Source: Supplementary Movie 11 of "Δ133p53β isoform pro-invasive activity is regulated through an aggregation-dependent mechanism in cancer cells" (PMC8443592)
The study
The authors study Δ133p53β, a shortened isoform of p53 lacking the N-terminal part of the protein, in cultured human cancer cells. They ask how its state inside the cell and its protein partners relate to its activity.

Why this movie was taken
It is one of three fluorescence recovery after photobleaching (FRAP) movies. Here, living H1299 lung cancer cells (which lack endogenous p53) were transfected with wild-type Δ133p53β fused to EGFP, without an added partner, and filmed 24 h later. Companion movies show EGFP alone and Δ133p53β-EGFP with mCherry-ΔNp63α. Green is the Δ133p53β-EGFP signal; there is no other marker. Single confocal view, zoomed in, 512 x 512 pixels. Protocol: 5 s of imaging before the bleach, 5 bleach passes of 1 s with full 488 nm laser power on an oval region 3 µm in diameter in the nucleus, then 30 post-bleach frames. The file has 40 frames; the frame interval is not stated explicitly, and no clock or scale bar is visible in the frames supplied.

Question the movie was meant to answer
Where is the tagged protein in the cell, and how does fluorescence in the bleached region behave over time?

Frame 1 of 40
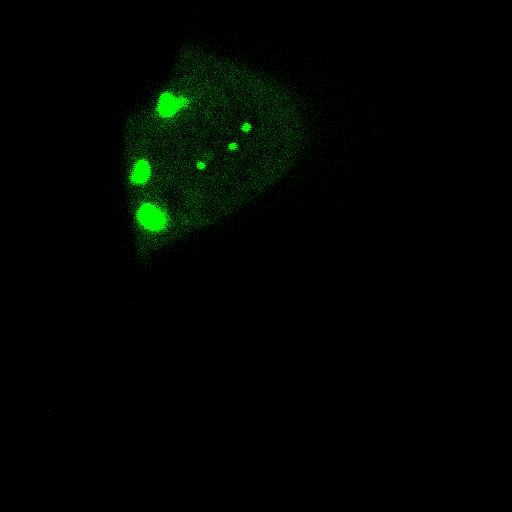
An H1299 cell, which makes no p53 of its own, is expressing Δ133p53β-EGFP, and the protein has split into two pools: a thin dispersed one and a few highly concentrated deposits. The isoform lacks the N-terminal transactivation domains and the start of the DNA-binding domain, and its β tail replaces part of the tetramerisation domain (PMC7698932). In mutant p53, a destabilised DNA-binding core exposes a hydrophobic segment that drives aggregation (PMC8233319), so these deposits are probably self-associated protein, although shape alone cannot separate solid aggregates from liquid-like condensates or protein bound to a nuclear body.

Three large deposits, one of them lobed as if two had joined, lie along one side of the faintly labelled area, and three small ones lie further inside. All six are saturated at their centres, so their true enrichment over the dispersed pool is underestimated. Without a nuclear marker, I cannot tell whether the faint area is the nucleus or includes cytoplasm, nor assign each deposit to a compartment.

No bleached area is visible yet, so this is the baseline. Bleaching a nuclear spot will destroy most of its EGFP fluorescence; apart from some EGFP that may switch back from a reversible dark state (PMC4169462), any return must come from unbleached protein moving in. Fast refilling would mean mobile molecules, while a lasting dark spot would suggest molecules held in place.

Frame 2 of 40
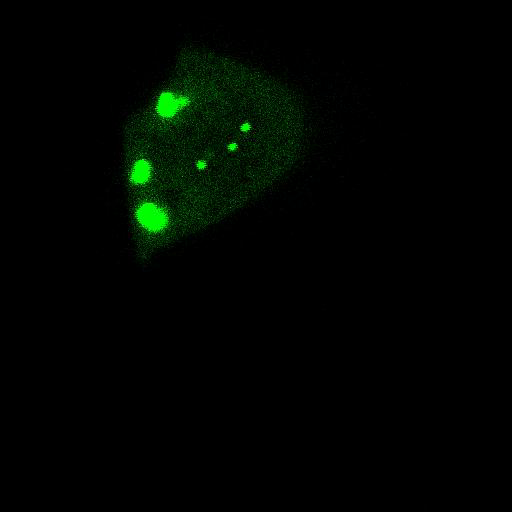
The Δ133p53β-EGFP distribution holds steady over this interval: all six deposits keep their places, and the dispersed pool keeps its level apart from pixel noise. The small deposits shift no more than frame-to-frame jitter, so none is visibly travelling or fusing. The lobed deposit also keeps its side bud. A very fluid droplet of this size would tend to round up within seconds, so the persistent bud leans slightly toward a stiff or tethered assembly, but one short interval cannot settle it.

This steadiness does not show that the molecules are immobile. If protein enters and leaves a deposit at equal rates, its brightness stays constant, and saturation would hide modest changes in the large deposits anyway. That is what the bleach is for, and no bleached spot has appeared yet. The stable signal also suggests that routine imaging causes little fading so far, which makes a usable baseline.

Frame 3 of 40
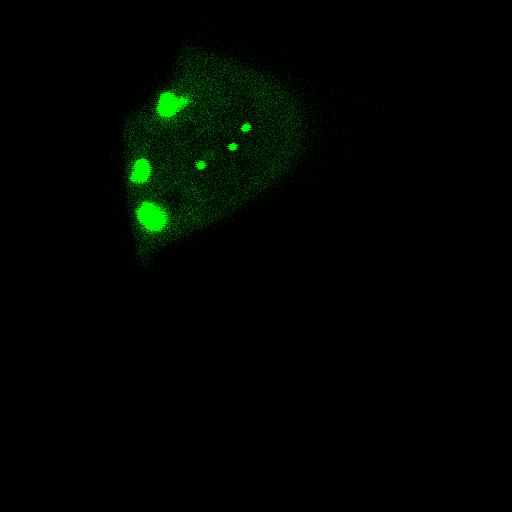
Δ133p53β-EGFP stays in the same two pools, with no bleached spot yet, so this is still baseline. All six deposits hold their places, and the dispersed protein shows no clear loss or gain. The neck between the lobed deposit and its bud looks slightly broader, but in a saturated deposit a small change in signal or focus could move the apparent edge that much, so I would not call it fusion. The bud still projects, leaving the earlier lean toward a stiff or tethered assembly weak but intact.

A faint patch beside the innermost small deposit is present in both frames, so it is unlikely to be noise. It may be another deposit lying mostly out of focus, or a slight local enrichment of dispersed protein. Either way, a single optical section probably undercounts the deposits. Whether molecules exchange between the two pools remains untested.

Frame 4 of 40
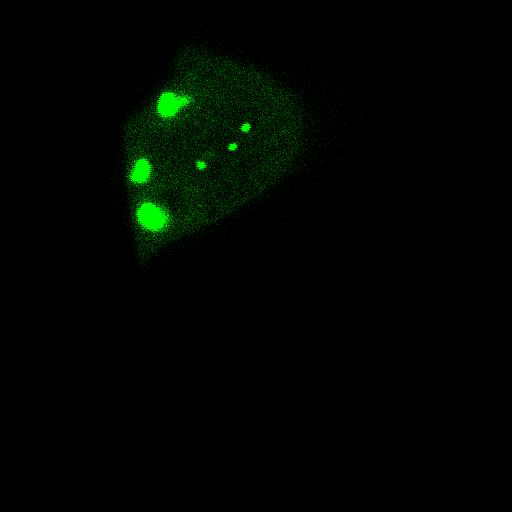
Δ133p53β-EGFP remains split between the same two pools, and no bleached spot has appeared, so this is still baseline. All six deposits keep their positions, and the dispersed protein shows no clear net change. The bud on the lobed deposit looks slightly fainter toward its tip but still projects. That difference is within flicker, so I see neither retraction nor fusion, and the case for a stiff or tethered assembly is no stronger than before.

The faint patch by the innermost small deposit persists, as does a dimmer area beside the largest deposit. The dispersed protein is therefore probably not perfectly uniform: some structure, perhaps a nucleolus or an organelle, may partly exclude it there, though without a compartment marker this is a guess. Steady positions show only that the deposits stay put as whole bodies; whether their molecules exchange still awaits the bleach.

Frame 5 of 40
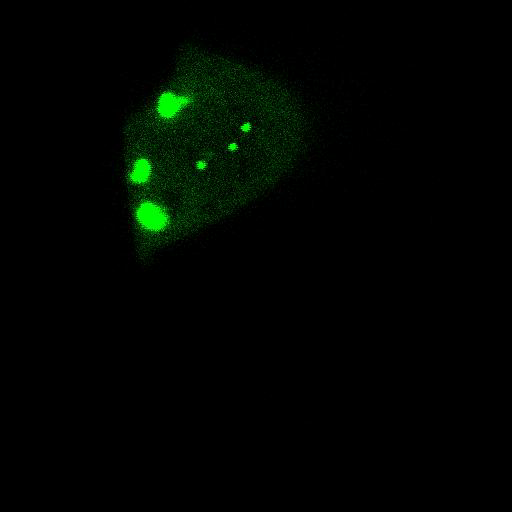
Δ133p53β-EGFP keeps the same two-pool arrangement, with no bleached spot. All six deposits stay in place, the bud on the lobed deposit still projects, and any difference in the dispersed protein is no larger than the usual flicker. The faint patch beside the innermost small deposit and the dimmer area next to the largest deposit both persist, which supports real unevenness in the dispersed pool rather than noise.

This may be the last baseline frame: 40 frames would fit five before the bleach, five bleach passes and 30 afterwards, at probably about one per second, though the interval is not stated. If so, the deposits have held still as whole bodies for only about five seconds, too short to exclude slow rounding or fusion. The baseline shows little fading, so a sharp local loss in the next frames could be credited to the bleach rather than to routine imaging.

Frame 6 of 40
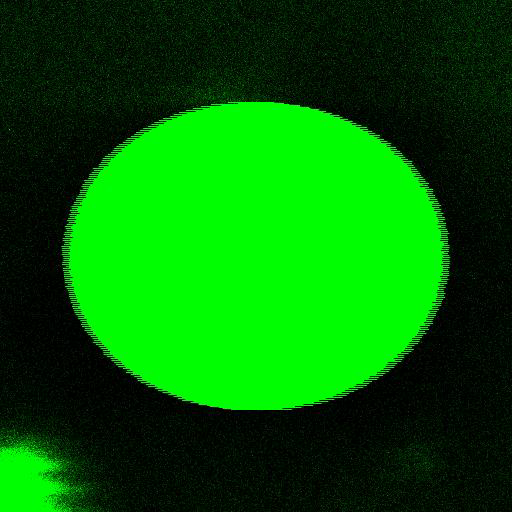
Full 488 nm laser power is now driving the EGFP in the chosen oval, so the bleach has begun. The filled oval is not a deposit that has grown or a sudden influx of Δ133p53β: its edge is the scanned boundary, and saturation hides both what lies inside and how much EGFP has been destroyed. Bleaching kills the fluorophore but should leave most of the fusion protein in place, so binding and exchange probably continue.

The view is also magnified for the bleach, so a deposit at the oval's corner looks enlarged without having changed. Its direction and spacing roughly fit the middle of the three small deposits, which would put the oval over the outermost small one, but this is a guess until the wider view returns. If so, the test will report exchange within a deposit, not only movement of dispersed protein. The dim surroundings cannot be compared with baseline brightness, and nothing here yet measures recovery.

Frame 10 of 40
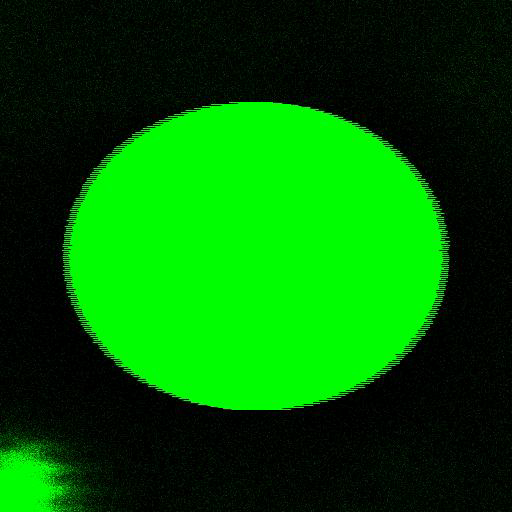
The dispersed Δ133p53β-EGFP around the oval is losing fluorescence as the laser keeps scanning it: the haze above the oval drops by about two-fifths after the first pass, then fades more slowly to about two-fifths of its starting level, and the faint patch on the far side from the neighbouring deposit disappears by the third or fourth pass. The bleached area is fixed, so dispersed molecules are probably diffusing into the beam, losing their fluorescence and mixing back out. In the companion movie the haze around the oval falls almost identically for EGFP alone, as expected of a mobile protein, although scattered laser light or detector depression beside the intense oval could contribute in both.

The neighbouring deposit keeps a saturated core, but the saturated area in view shrinks by about a fifth, mostly after the first pass. It probably lies close enough to the oval for the laser to clip it, so the loss need not mean exchange with the dispersed pool. The oval itself still conceals how much EGFP is destroyed. The depleted dispersed pool also leaves less fluorescent protein for refilling, so weak recovery alone would not prove immobility.

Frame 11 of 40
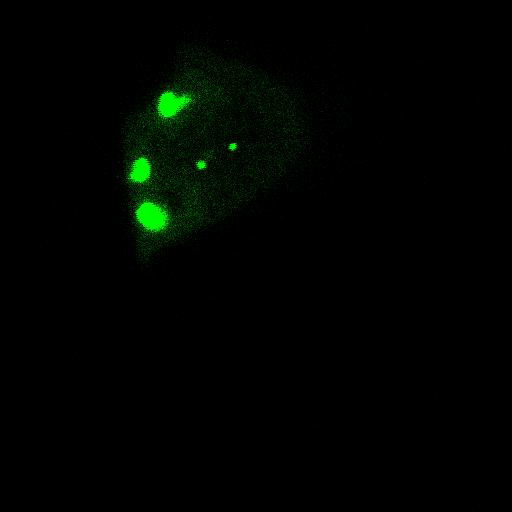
The bleach has removed the fluorescence of one whole Δ133p53β-EGFP deposit: with the wide view back, the outermost of the three small ones is missing while the other five remain. This supports the earlier guess about where the oval lay. The fusion protein itself is probably still there with its fluorophores destroyed. Drifting out of focus could also hide a deposit, but the timing and place make bleaching much likelier.

The dispersed pool is depleted too, and unevenly: it keeps under half its baseline signal close to the lost deposit and about three-quarters near the large ones, with no sharp oval edge between. Dispersed molecules have therefore probably moved through the beam and partly mixed, but have not evened out across the cell. The middle small deposit has lost nearly a fifth of its signal in the same step while the innermost is unchanged, so the laser probably clipped the nearest neighbour.

This is the starting point for recovery, too early to call the deposit immobile. Because the whole deposit was bleached, refilling must come from the dispersed pool, not from internal mixing, and little of the nearby pool is still fluorescent.

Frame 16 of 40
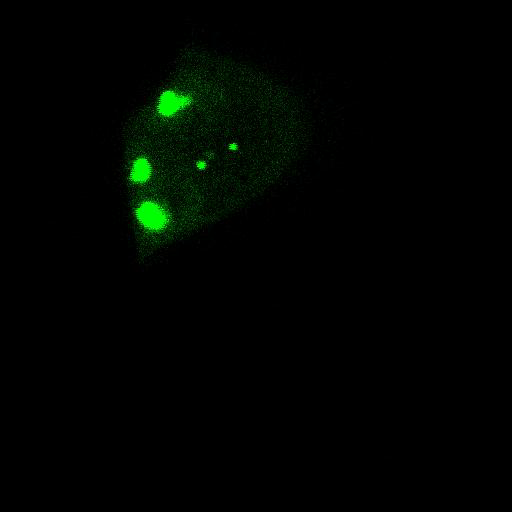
Dispersed Δ133p53β-EGFP is flowing back around the bleached deposit while the deposit itself stays dark. Over these five intervals, probably about five seconds, the haze near the site climbs from under half to about three-fifths of its baseline level, with a smaller rise near the large deposits. The dispersed pool is therefore mobile over seconds, although some EGFP leaving a reversible dark state could add to the rise (PMC4169462).

The site of the lost deposit brightens little beyond this haze. Saturation is not hiding a return, because the faint patch by the innermost small deposit, far weaker than the lost one was, is still detectable. Fluorescent protein thus reaches the site, in reduced supply, but hardly accumulates there. Probably bleached molecules stay bound in the deposit and vacate few places, as expected of a tightly self-associated assembly or of a droplet that rarely trades molecules with its surroundings. The depleted supply could still slow refilling, and laser damage might have locked the protein in place.

The two neighbouring small deposits stay put and sharp, which argues against general focus drift. The lobed deposit keeps its bud. Slow exchange over tens of seconds remains possible.

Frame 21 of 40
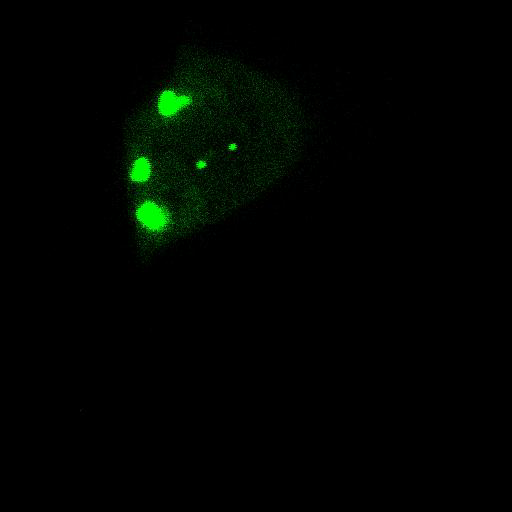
The bleached Δ133p53β-EGFP deposit stays dark, probably about ten seconds after the bleach, while the refilling of the dispersed pool around it is slowing. The deposit was saturated before bleaching, far above the haze, so replacing about a tenth of its protein should already produce a point as strong as the faint patch by the innermost deposit. No such point appears. A few per cent could still be missed among flicker. If exchange is a simple steady turnover, molecules probably stay bound for well over ten seconds.

The haze near the site has reached only about two-thirds of its baseline level, whereas that around the large deposits keeps most of its signal, and the change from one to the other is abrupt. Free mixing should have smoothed it, so a barrier probably separates the two pools. The nuclear envelope is a good candidate, with the small deposits inside it and the large ones outside, though glow from the large deposits exaggerates the contrast.

The unbleached deposits and the bud hold their places. The depleted supply or laser-induced locking could still contribute to the lack of recovery.

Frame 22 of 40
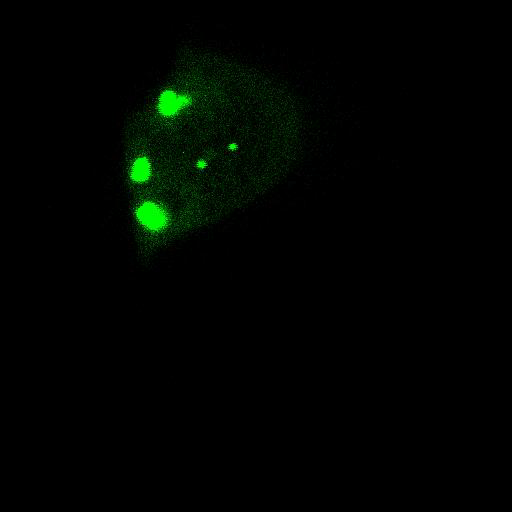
The bleached Δ133p53β-EGFP deposit still shows no return: no point rises above the haze beyond the middle small deposit, and one more interval, probably about a second, adds little to the case for slow exchange. The dispersed protein around the site shows no clear net gain or loss, and the five unbleached deposits stay in place.

The bud on the lobed deposit looks dimmer toward its tip, with a sharper notch where it meets the main body. Similar flicker appeared before the bleach, so this is not evidence that the bud is detaching or losing protein. The bud probably sits nearer the detection ceiling than the main body, or partly out of the focal plane, so small signal changes show there first. It could also be a separate deposit resting against the larger one; in that case, its failure to merge would say less about stiffness than earlier notes implied.

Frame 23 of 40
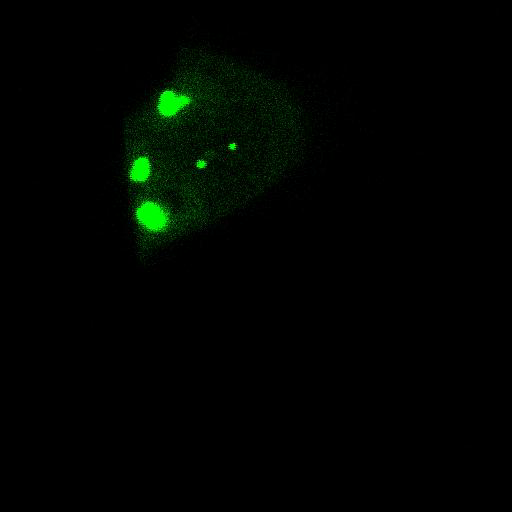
The bleached Δ133p53β-EGFP deposit still takes up no clearly visible fluorescent protein: no point has appeared beyond the middle small deposit, probably about twelve seconds after the bleach. One more interval barely strengthens the case for slow exchange, and sparse supply or laser-induced locking remains possible.

The bud on the lobed deposit is bright to its tip again and its notch has filled in, so the previous dimming was reversible flicker, not protein loss or detachment. The middle small deposit stays at about four-fifths of its original signal, where the bleach left it; its slight change here is flicker, so it is neither shrinking further nor regaining what it lost.

The dispersed protein shows no clear net change. Its dimmer area beside the largest deposit, first noted before the bleach, is still there, which fits a structure that partly excludes the protein, perhaps a vesicle or other organelle, better than local depletion by the laser.

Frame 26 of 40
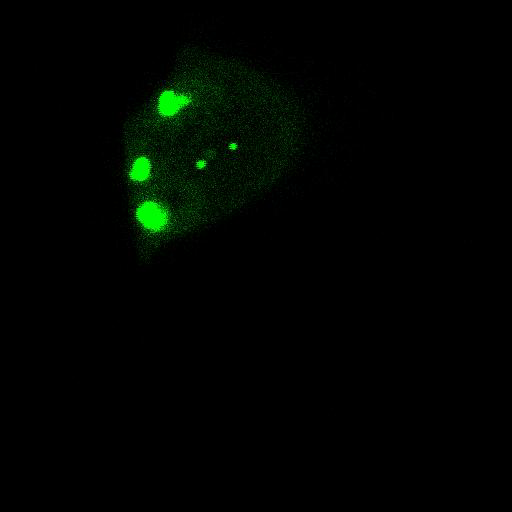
The bleached Δ133p53β-EGFP deposit still regains no detectable fluorescence, now probably about fifteen seconds after the bleach and halfway through the post-bleach frames. No point has formed beyond the middle small deposit, so any replacement of its bleached molecules remains below detection. This extends the evidence for slow exchange, but sparse supply and laser-induced locking remain alternatives.

The faint patch beside the innermost small deposit fades and then becomes clearer again. It lies between the two surviving small deposits and was present before the bleach, so it is not the lost deposit returning. Its variation is within flicker, and I do not read it as new protein gathering.

The five unbleached deposits keep their places and the bud its projection, its tip again only flickering. The dispersed pool shows no clear net loss, so fading from routine imaging is unlikely to be masking a substantial recovery.

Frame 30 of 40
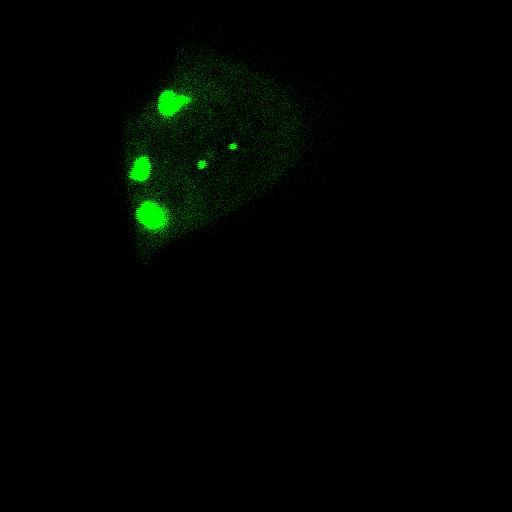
The bleached Δ133p53β-EGFP deposit still gains at most a trace of fluorescent protein, probably about nineteen seconds after the bleach: its site beyond the middle small deposit stands hardly above the haze. If its molecules turned over steadily within a few seconds, several rounds of replacement would have passed by now, so most are probably held in place, although sparse supply or laser-induced locking remains possible.

The two surviving small deposits offer a second check. The bleach darkened about a third of the dispersed pool around them, so rapid exchange would bring dark molecules into them and dim them. The innermost, which the laser did not visibly hit, keeps its full signal, including its unsaturated rim. The middle one stays at the level to which the bleach cut it, without further loss or regain. Slow exchange fits both, and the innermost deposit was not exposed to the full laser, so laser-induced locking is a poorer explanation for it. Saturation could hide a modest loss at their centres.

The large deposits and the bud hold their shapes, and the dispersed pool shows no clear net change beyond flicker.

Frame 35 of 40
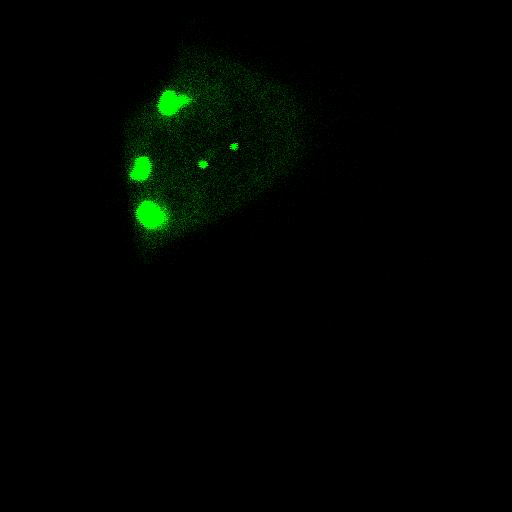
The bleached Δ133p53β-EGFP deposit still shows no clear refilling, now probably about twenty-four seconds after the bleach: its site beyond the middle small deposit holds at most a trace above the haze, a few per cent of its former visible signal. Most of its molecules are therefore probably retained well beyond this time, as in a tightly self-associated assembly or a droplet that rarely exchanges. Sparse supply and laser-induced locking are still not excluded.

The two surviving small deposits have edged together away from the large ones, keeping their spacing. The shift is tiny, roughly a tenth of a micrometre if the bleach oval is taken as a scale, but it exceeds their usual jitter and both share it. The large deposits do not follow it; the largest slips slightly along the cell's side instead. The small deposits may therefore share a scaffold, such as the nucleus, that creeps relative to wherever the large ones sit, but no compartment marker can test this.

The faint patch beside the innermost deposit and the bud both persist, and the dispersed protein shows no clear net loss, so fading does not explain the missing recovery.

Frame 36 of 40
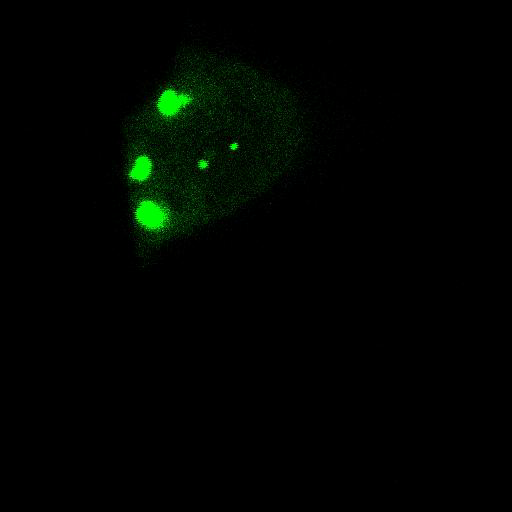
The bleached Δ133p53β-EGFP deposit remains dark, probably about twenty-five seconds after the bleach, with no point rising clearly above the haze beyond the middle small deposit. One more interval adds little to the case for slow exchange with the dispersed pool.

The two surviving small deposits hold their positions and spacing, so their slight shift has not visibly continued, though creep that slow would not show in one interval. The bud on the lobed deposit dims a little at its tip, as it has reversibly before, and the dispersed protein shows no clear net change.

The missing recovery cannot by itself favour a solid aggregate over a fluid droplet: with the whole deposit bleached, the test reports entry from outside, not internal mixing. A droplet that is fluid inside but rarely trades molecules with a sparse surrounding pool could also stay dark.

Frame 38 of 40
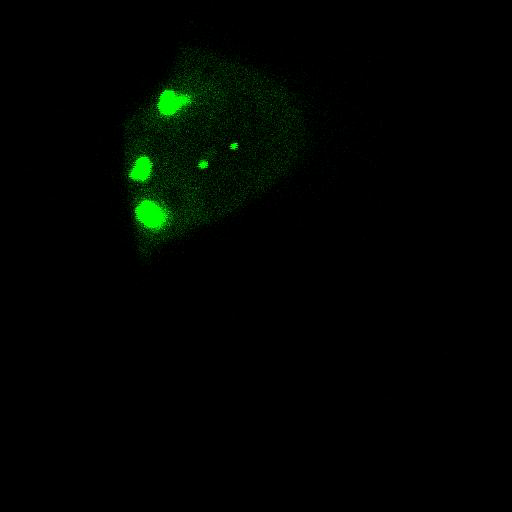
The bleached Δ133p53β-EGFP deposit remains nearly dark, probably about twenty-seven seconds after the bleach, with at most a trace above the haze beyond the middle small deposit, about a twentieth of its former visible signal or less. Two more intervals fit slow entry from the dispersed pool but do not separate a solid aggregate from a droplet that rarely exchanges with it. New synthesis is unlikely to help on this timescale, because fluorescent proteins take minutes to tens of minutes to mature (PMC5802385); any refilling would have to draw mainly on protein that was already fluorescent.

The dispersed protein looks slightly brighter across much of the labelled area. The rise is broad and close to flicker, and no deposit visibly shrinks, so I do not read it as release from the deposits, though saturation could hide a small loss. The notch beside the lobed deposit's bud fills in again, as before, without lasting rounding, and the two surviving small deposits stay put.

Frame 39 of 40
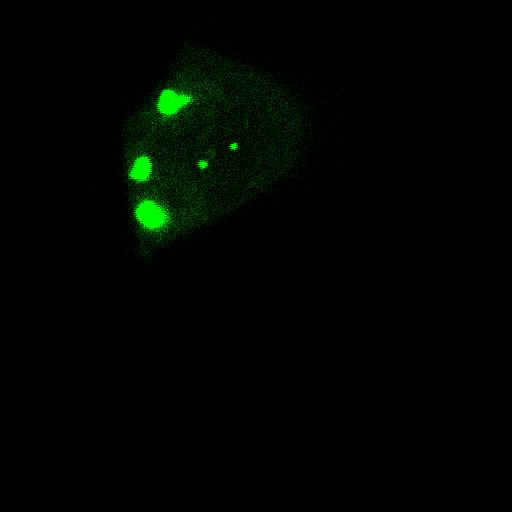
The bleached Δ133p53β-EGFP deposit still takes up at most a trace of fluorescent protein, probably about twenty-eight seconds after the bleach: its site beyond the middle small deposit is barely brighter than the haze. The two surviving small deposits have kept their spacing, so the bleached one has probably also stayed put, and the missing signal is unlikely to mean that it recovered somewhere else. This still fits slow entry from the dispersed pool, with sparse supply and laser-induced locking not excluded.

The dispersed protein looks slightly dimmer again, so the small rise in the last note was reversible flicker, as suspected, and not protein released from the deposits. The faint patch beside the innermost small deposit persists. The bud on the lobed deposit is bright to its tip and tapers into the main body, but it still projects, so there is no sign of lasting rounding or fusion.

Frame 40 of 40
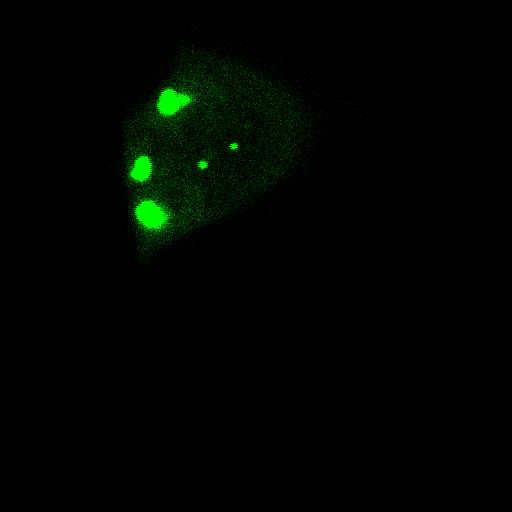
The bleached Δ133p53β-EGFP deposit ends the movie without substantial recovery, probably about twenty-nine seconds after the bleach. A very faint smudge now lies beyond the middle small deposit, where the lost one was. One frame could be flicker, but averaging shows the site creeping up through the recovery, from roughly one per cent of its former visible excess over the haze in the first five post-bleach frames to about five per cent in the last five, more than other patches of haze changed. The trace is therefore probably real, and slow entry is its likeliest source; EGFP leaving a dark state could contribute. Because the starting signal was saturated, the true fraction is smaller still.

The dispersed pool has refilled faster but not fully, reaching about two-thirds of baseline around the site. The five unbleached deposits and the bud persist. Overall, the cell probably holds a mobile dispersed pool and deposits that take in little protein from it over half a minute. That fits aggregation, but does not exclude a droplet that rarely exchanges, sparse supply or laser-induced locking. The compartment of each deposit remains unproven.

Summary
In this H1299 cell, Δ133p53β-EGFP exists as a thin dispersed pool plus six concentrated deposits: three large ones along one side and three small ones further in. Assuming about one frame per second, the deposits hold steady through the baseline (frames 1-5, about 5 s). The bleach (frames 6-10, about 5 s) removes the fluorescence of the outermost small deposit, cuts the middle one by nearly a fifth, and depletes the dispersed pool. In frame 11 that pool keeps about 45% of its baseline near the bleached deposit and about 76% near the large ones. It then refills with a time constant of about 4-6 frames, levelling off near 64% and 85%, so the dispersed protein is mobile over seconds.

The bleached deposit does not follow. From frame 11 to frame 40 (about 29 s) it regains at most a trace, about 5% of its former visible signal. The innermost deposit keeps its signal although the haze around it fell by about a third. The deposits therefore probably exchange little protein with the dispersed pool over half a minute. Tight self-association, as in aggregates of destabilised p53, would explain this. A droplet that rarely exchanges, a depleted supply or laser-induced locking could too.

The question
The movie answers this partly. Δ133p53β-EGFP lies in bright deposits and a weak dispersed pool (frames 1-5), but without a nuclear or cell-boundary marker the compartments cannot be assigned. The recovery part is clearer: the bleached deposit is present in frame 1, gone in frame 11, not visible in frame 21, and only a smudge in frame 40, while the dispersed haze around it recovers in part by frame 21. Frames 6-10 cannot measure bleaching inside the oval because it is saturated. Little recovery means slow entry into one deposit; it does not prove a solid aggregate. Even EGFP alone, in the companion movie, leaves a sharply bounded round area, probably the nucleus, that regains less than half its signal, so incomplete recovery by itself does not prove immobility. The stronger evidence is the contrast between haze and deposit within this cell. Saturated starting brightness and the unstated interval prevent a true recovery fraction or rate, and one cell cannot show how typical this is.

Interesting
The large and small deposits may sit in different compartments. Well after the bleach (frames 21-40) the haze around the large deposits stays fuller than that around the small ones, with an abrupt step between that does not even out. Between frames 1 and 40 the large deposits also shift together along the cell's side, while the surviving small ones move away from them. A nuclear envelope around the small deposits would explain both; confidence is moderate, because the shifts are only a few pixels and glow from the large deposits adds to the step. Nuclear and lamina markers would test it.

The lobed deposit keeps its bud throughout. It could be stiff, or two deposits touching without merging; I am confident of the persistence, not the cause. Unsaturated z-stacks and bleaching half of a large deposit would separate internal mixing from outside exchange.

The smudge in frame 40 caps a slow rise at the site, seen only when frames are averaged. The rise exceeds changes elsewhere in the haze, so I have moderate confidence that it is real; slow entry is likeliest, with EGFP leaving a dark state as an alternative. Imaging for many minutes with unsaturated detection, plus a photoconvertible tag, would distinguish new arrivals from leftover fluorescence.

